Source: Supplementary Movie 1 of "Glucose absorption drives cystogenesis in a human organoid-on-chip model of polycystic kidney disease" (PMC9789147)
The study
The authors grow kidney organoids from human pluripotent stem cells, with or without gene-edited loss of a polycystic kidney disease (PKD) gene, place them in flow channels, and test how fluid flow and the surrounding medium affect the organoids and their cysts.

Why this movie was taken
It compares the two genotypes under flow. Left panel, labelled PKD organoid: PKD2-/- organoid from the WTC11 iPS cell line. Right panel, labelled Control organoid: a control without the PKD mutation. Organoids were grown in static culture until tubules had formed, with small cysts in the PKD cultures, then moved into channels (0.4 mm high) thinly coated with matrix and left overnight to attach. Medium was pumped over them at a wall shear stress of 0.2 dynes/cm2. Phase contrast, with no fluorescent marker. One frame every 5 min; the printed clock runs from 00:00 to 04:40 h. Scale bar 200 µm (drawn in the left panel).

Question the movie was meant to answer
How do the size and shape of PKD and control organoids, and of their different parts, behave over several hours of flow?

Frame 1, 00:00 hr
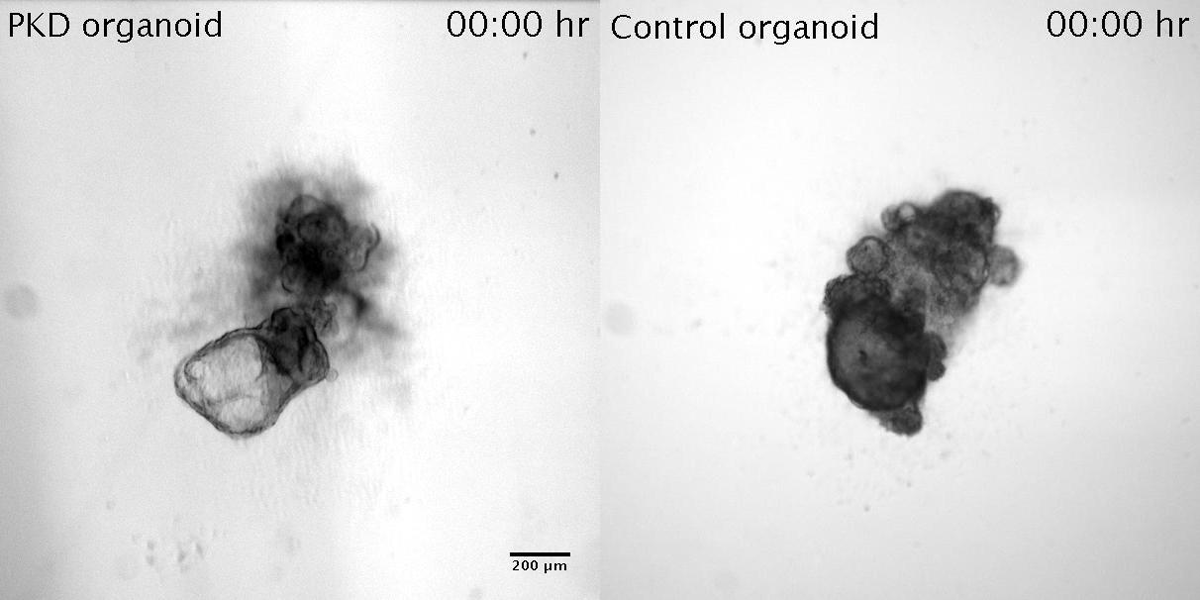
These kidney organoids are small pieces of nephron-like tissue grown from stem cells, in which tubule epithelium, podocyte clusters and stroma develop together without a working blood supply or urine outlet. In tubules, epithelial cells seal a lumen with tight junctions and move salts, sugars and water across themselves, so lumen volume depends on the balance of transport in each direction and on how easily the wall stretches. Polycystin-2, a cation channel of the primary cilium and ER, normally helps keep tubule diameter in check; without it, tubules balloon into cysts. Because the lumens are closed, the pumped medium should mostly shear the organoid's outer surface while renewing its solutes, so the movie can test whether cysts and solid tissue respond differently.

At the start, the PKD2-/- organoid already has a cyst, its clear, fluid-filled lumen roughly 300 µm across and enclosed by a thin wall. The wall is angular and creased, so the cyst is probably not under high pressure. It joins dense tissue, near a second cluster of rounded structures lying partly out of focus. The control is mostly compact, with small rounded buds and a dark, thick-edged lobe, but no comparable clear cyst. One frame cannot show growth or a flow response.

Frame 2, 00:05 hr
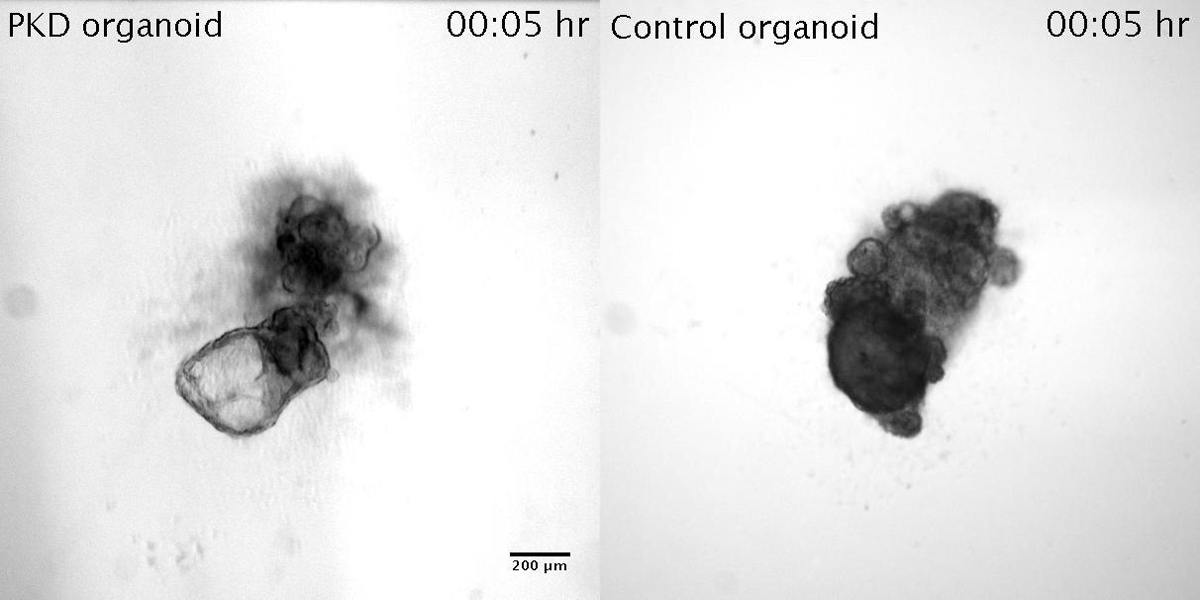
Neither organoid has measurably changed size in these first five minutes of flow. The PKD2-/- cyst keeps its outline and its junction with the dense tissue, so net fluid movement into or out of its lumen is too small to see so far. The faint creases and the small ring inside the cyst's free end look different, which could mean the slack wall is shifting slightly, but a small change of focus would do the same.

The control's large lobe looks darker, yet its edge and the neighbouring buds hold their size and position. Because the background brightened at the same time, this is more likely a change in exposure or focus than tissue compaction.

Both organoids also stay in place, which suggests their overnight attachment is holding against this low shear. Any response by transport, growth or cell rearrangement would have to build up over a longer time.

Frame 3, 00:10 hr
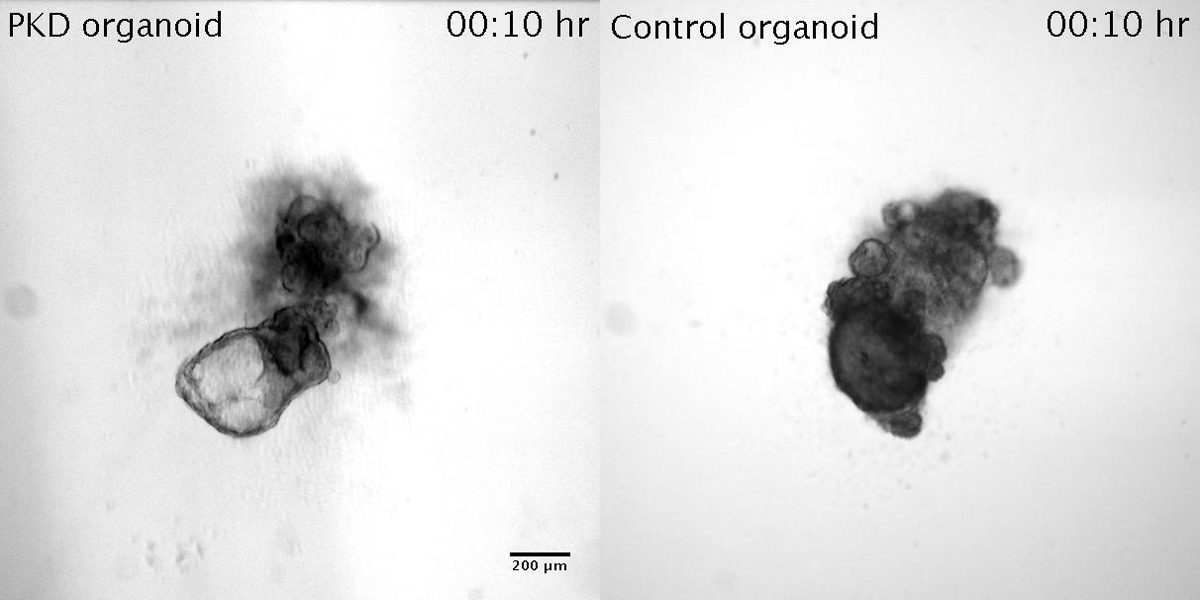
Over these five minutes neither organoid's outer size changes measurably, but the wall of the PKD2-/- cyst may be starting to shift. The small ring near the free end narrows and the fold across the lower lumen looks darker and more broken, while the curved crease next to the dense tissue stays sharp and the outer contour moves by only a few micrometres. The slack epithelium is therefore changing how it folds or tilts rather than smoothing out. A lumen that was filling would be expected to open such folds before it had to stretch its perimeter, and that is not clearly seen. Gentle flow-driven flexing, slow contraction or a small focus change would all fit, so this is no evidence of swelling.

In the control, the large lobe is slightly paler again while its edge and the rounded buds keep their size. That reversal strengthens the earlier reading that its darkening was optical rather than compaction. The buds' steady diameters also give no sign of net fluid gain or loss.

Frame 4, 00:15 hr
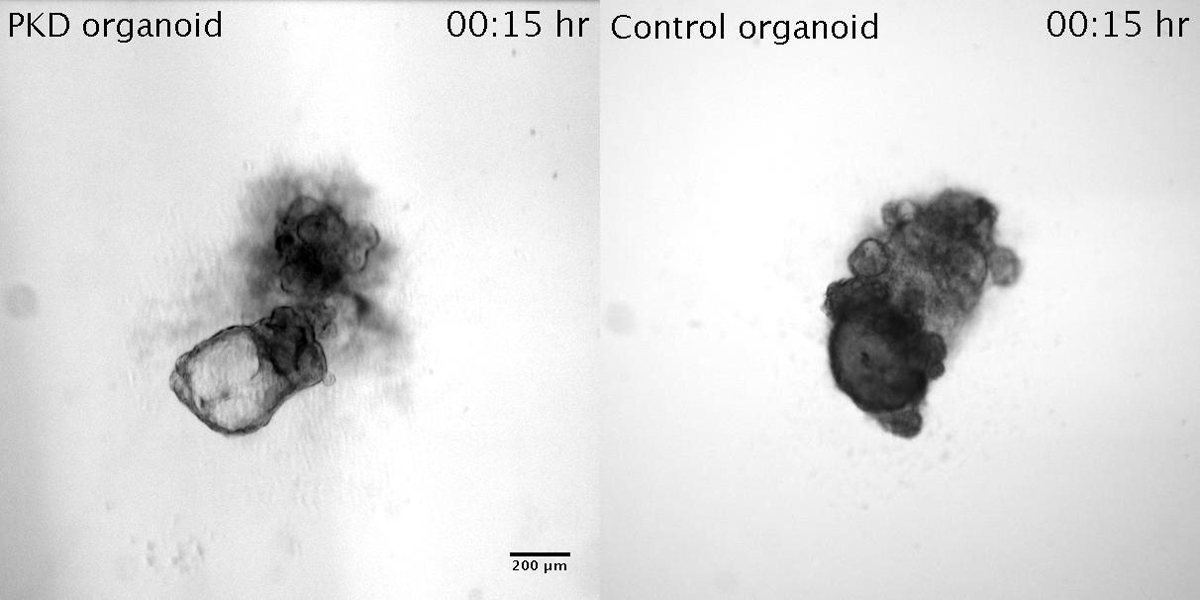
The PKD2-/- cyst is now shifting as a unit. In a single five-minute step its free end and lower wall move about 20 µm, and the small lobe at its dense end and the tiny bud beside it about 13 µm, all in the direction of the free end. The neighbouring cluster of rounded structures stays put to within a few micrometres, so this is not stage drift. The cyst's length hardly changes, so it has mainly been displaced, with little sign of swelling. Probably the cyst swings on the tissue joining it to the cluster, pushed by the medium or pulled by cell contraction. My earlier remark about attachment therefore needs narrowing, because the cyst itself is not rigidly held.

The ring that lay inside the free end is gone, and two faint bulges now stand in profile there beside a fold, while a dark fleck appears inside the lower wall. Parts of the wall that had faced the viewer have probably turned to the edge, so the cyst has rolled a little as well as moved. A slack epithelium that flexes or tilts fits this better than steady filling, though modest fluid uptake remains possible.

The control's lobe and buds keep their size and place.

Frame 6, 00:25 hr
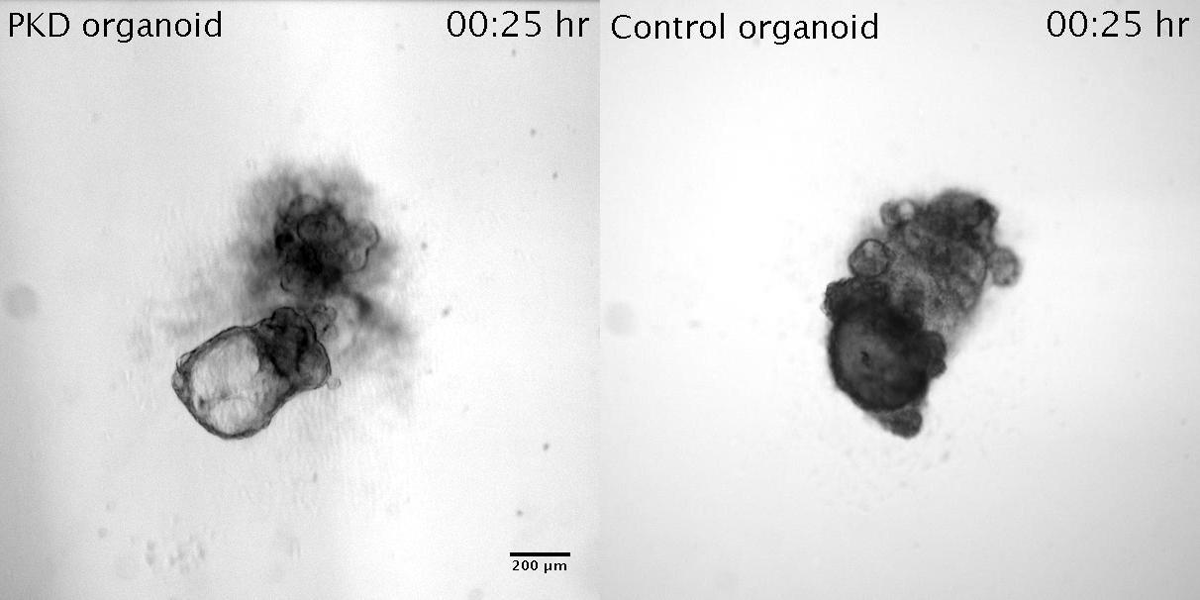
The PKD2-/- cyst does not keep moving in its earlier direction: part of it comes back, and it begins to spread slightly. Over ten minutes the lobe at its dense end and its tiny bud return about 10 µm, opposite to the previous shift, and the lower wall moves outward by about 10 µm. The free end and upper wall stay within a few micrometres, and the neighbouring cluster is fixed. Most of this happens in the first five minutes. A tethered cyst that had been swung aside and then settled partly back, through elastic recoil of the connecting tissue or relaxing contraction, would behave this way. A sudden loss of attachment would not.

Shape is changing slightly too: the lobe looks a little rounder, and the bulges at the free end stand out more clearly. Because the lower wall and lobe move outward while the opposite sides hold, a little fluid may also be entering. The cyst gains only a few percent in length at most, however, so a tilt would look much the same.

The control's lobe and buds show no comparable displacement or size change, probably because its compact tissue resists bending.

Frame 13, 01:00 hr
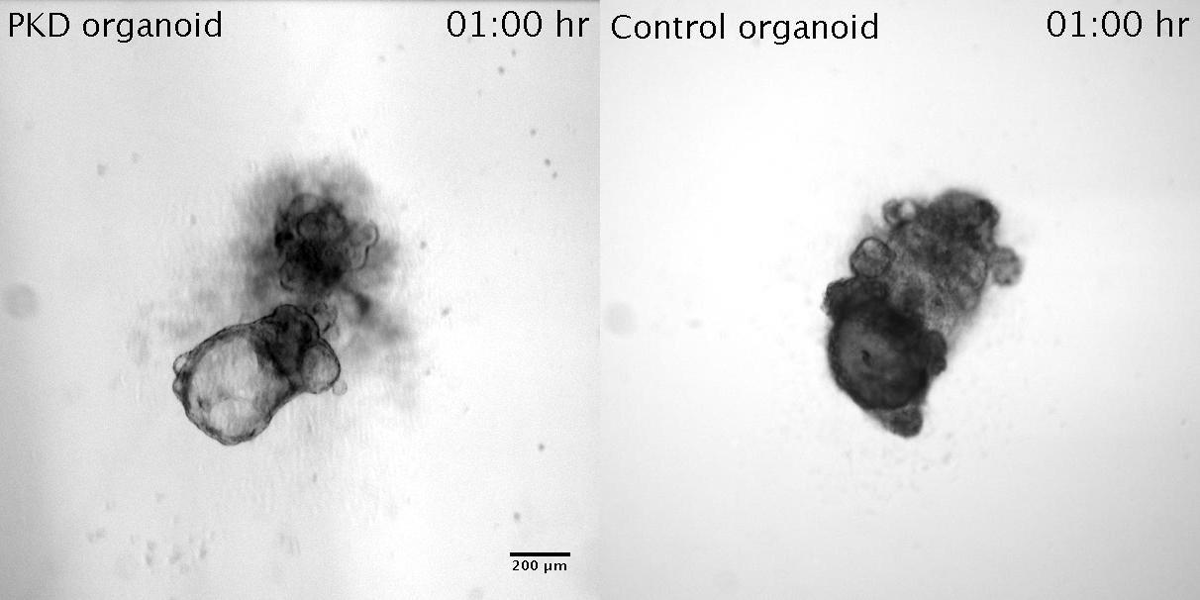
The PKD2-/- organoid now appears to be taking fluid into its lumens, because its cyst wall moves outward on several sides. Over 35 minutes the free end stays almost in place, while the lower wall advances about 20 µm and the lobe at the dense end about 30 µm, so overall length grows roughly 5%. Creases along the wall smooth out. The lobe steadily rounds and clears into what looks like a second fluid-filled compartment, and a small blister at the free end becomes more distinct.

I favoured tilting earlier, but spreading around a fixed end makes swelling the better reading, though some rotation may add to it. Probably the epithelium moves solute inward, by chloride secretion or by absorption of solutes such as glucose from the medium, and water follows by osmosis. Phase contrast cannot separate these. Unfolding could supply much of the needed wall area, since half an hour is too short for much cell division.

The control, under the same nominal shear, keeps its outline and bud diameters.

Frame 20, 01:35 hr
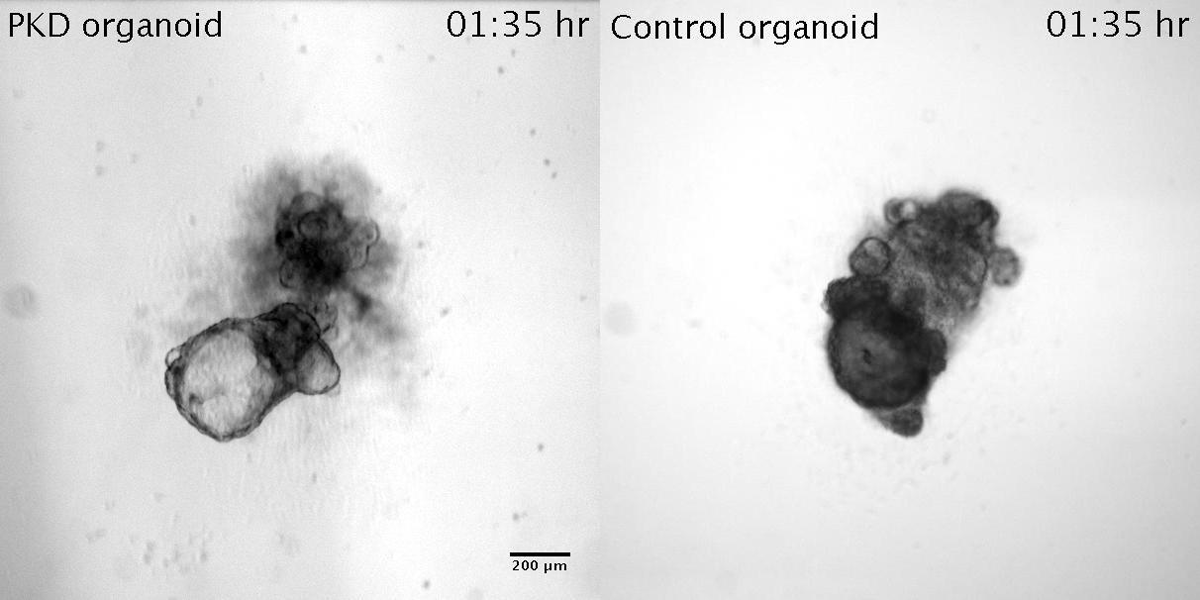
The PKD2-/- cyst keeps getting longer, but it now extends at the end that was still before. Over 35 minutes its free end creeps outward about 25 µm while the small lobe at the other end holds its place, adding another 4-5% to overall length. The upper wall advances about 20-25 µm, while the lower wall, which had advanced, draws back by 10 µm at its outermost point and 20 µm or more near the lobe. A dark fleck in the cyst travels with the free end. Two opposite walls moving the same way means that much of this is the cyst shifting or pivoting toward its upper wall. Some fluid uptake probably continues, since the profile still gains length and slightly more width and the inner fold fades, but a flat view cannot give volume.

The small lobe has become more pointed and its bleb is hidden, so my earlier remark that it was steadily rounding does not hold as evidence of inflation. Perhaps its wall is tugged as the main cyst pulls away, or it has simply turned.

The control's lobe and buds still keep their size, so its closed structures show no comparable fluid gain under the same nominal shear.

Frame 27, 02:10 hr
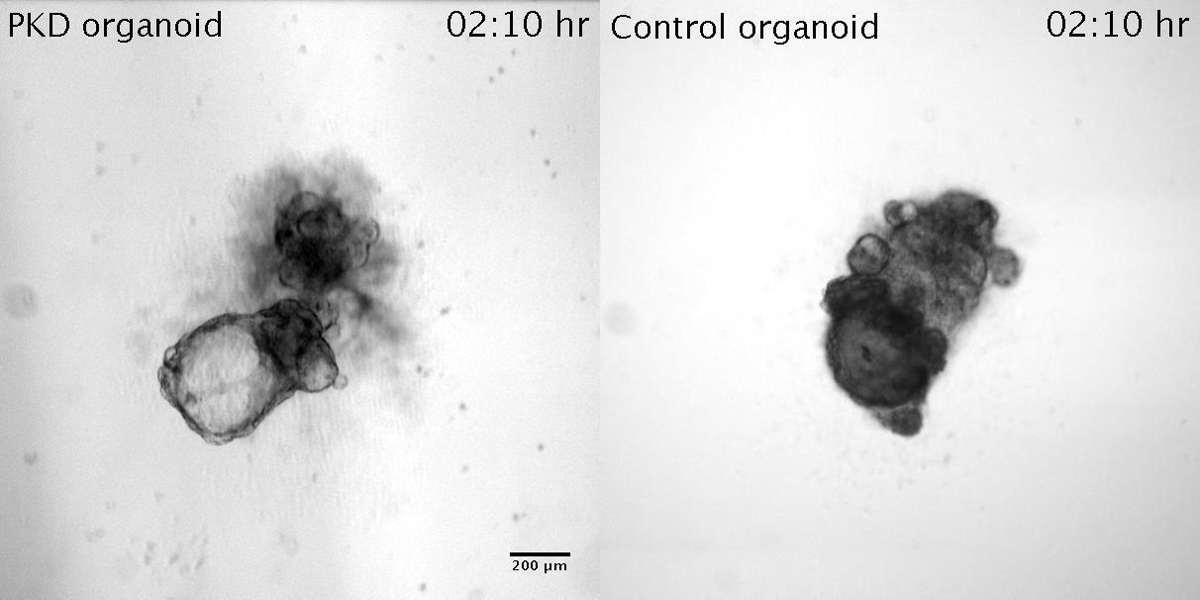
The main chamber of the PKD2-/- cyst is probably still taking up fluid, because it now grows in width as well as length. Over 35 minutes its free end creeps outward about 20 µm, while the upper and lower walls separate by roughly 15-25 µm, which sliding or pivoting alone would not readily produce. The lower wall's earlier retreat was therefore a temporary shift. The steady pace suits continuing solute transport with water following, and the fading internal fold suggests that slack epithelium is still supplying wall area. The outline remains bumpy, so the wall is probably not yet fully taut.

The small lobe does not enlarge. It retracts slightly and looks rounder, while a tiny bleb at its tip comes clearly into profile. The lobe may be a separate lumen with its own transport balance, or it may simply be turning.

The control's buds keep their diameters, with shifts of no more than about 10 µm, so the expansion remains confined to the PKD2-/- cyst.

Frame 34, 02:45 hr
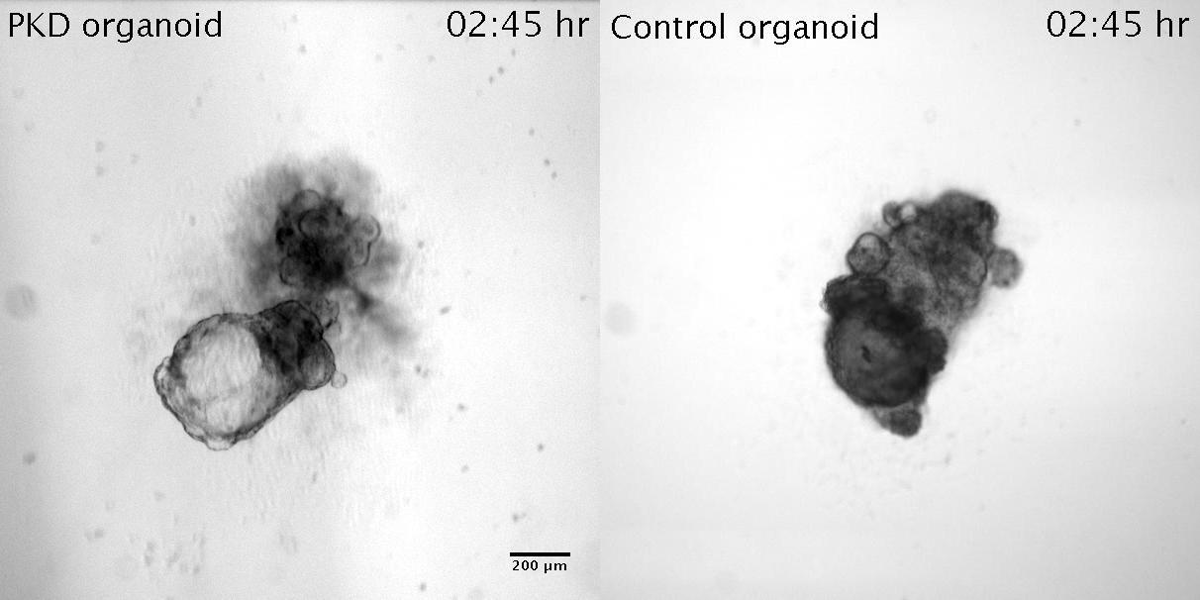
The PKD2-/- cyst is still expanding, while the organoid also appears to roll slightly. Over 35 minutes its free end and lower wall each creep outward about 15-20 µm. The crest of the upper wall barely moves, but its shoulder toward the free end bulges out by a similar amount, so the main chamber becomes wider and fuller. The lobe at the dense end retracts about 10 µm, so overall length gains little. Continued solute and water entry is the likeliest cause of the widening, although rolling could expose a broader profile and mimic part of it.

The lobe does not simply deflate: it becomes darker and tucks against the dense tissue, its outline still round. This favours the turning I suggested earlier over fluid loss, and the shifting lumen crease fits. Small blisters at the free end and lower wall become clearer in profile, so the outer wall is becoming more scalloped even as the lumen enlarges. The epithelium remains uneven, perhaps with locally softer patches or small side lumens.

The control's lobe and buds keep their size, so its compact epithelium still shows no comparable filling or movement.

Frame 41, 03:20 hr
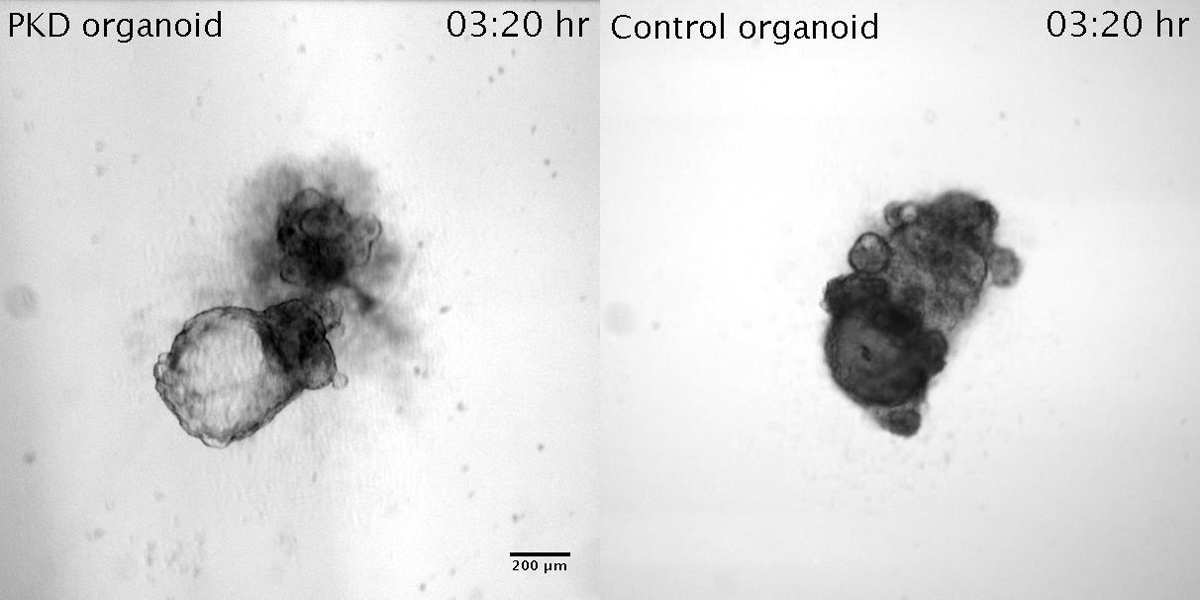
The main chamber of the PKD2-/- cyst is rounding up rather than lengthening. Over 35 minutes its upper wall bulges gradually outward by about 20-25 µm, while the free end stays in place and the lower wall barely moves. A clearer notch now separates this bulge from the dense tissue. Continued fluid entry would tend to push a slack epithelial sac toward a rounder shape, and firmer tissue at its base would resist and leave such a notch. The gain in width is modest, though, and one focal plane cannot show whether the depth, and so the volume, also grew.

The organoid probably still rolls a little. The small lobe darkens and merges further with the dense tissue while the bleb at its tip remains, which fits overlap better than emptying. The free end and lower wall keep their small blisters, so the wall is still uneven.

The control's lobe and buds keep their size and place.

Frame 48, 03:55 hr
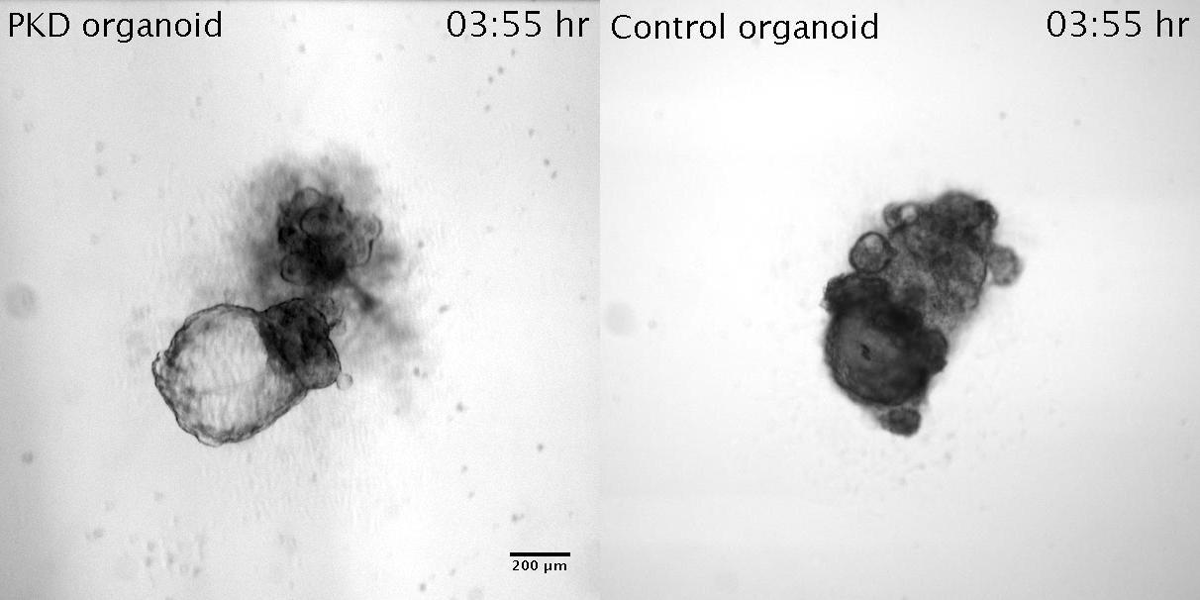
The PKD2-/- cyst is now changing slowly, and most of the movement is at or near its dense end. Over 35 minutes the small lobe and the bleb at its tip creep outward about 10-15 µm, and the stretch of lower wall next to the lobe bows outward by about 15 µm. The free end and the rest of the lower wall nearly hold their places, and the upper wall bulges by 10 µm at most. Overall length therefore gains only a few percent.

The lobe also separates more clearly from the dark tissue, which supports the earlier view that it was overlapped and had not emptied. Its reappearance probably reflects slight rolling back, although pressure from the main chamber could push both the lobe and the adjoining wall outward.

The blisters at the free end and lower wall persist, so the outer wall has not become evenly taut. A faint fold still crosses the lumen, and some slack epithelium probably remains to be taken up.

The control's lobe and buds again keep their size, with no comparable expansion.

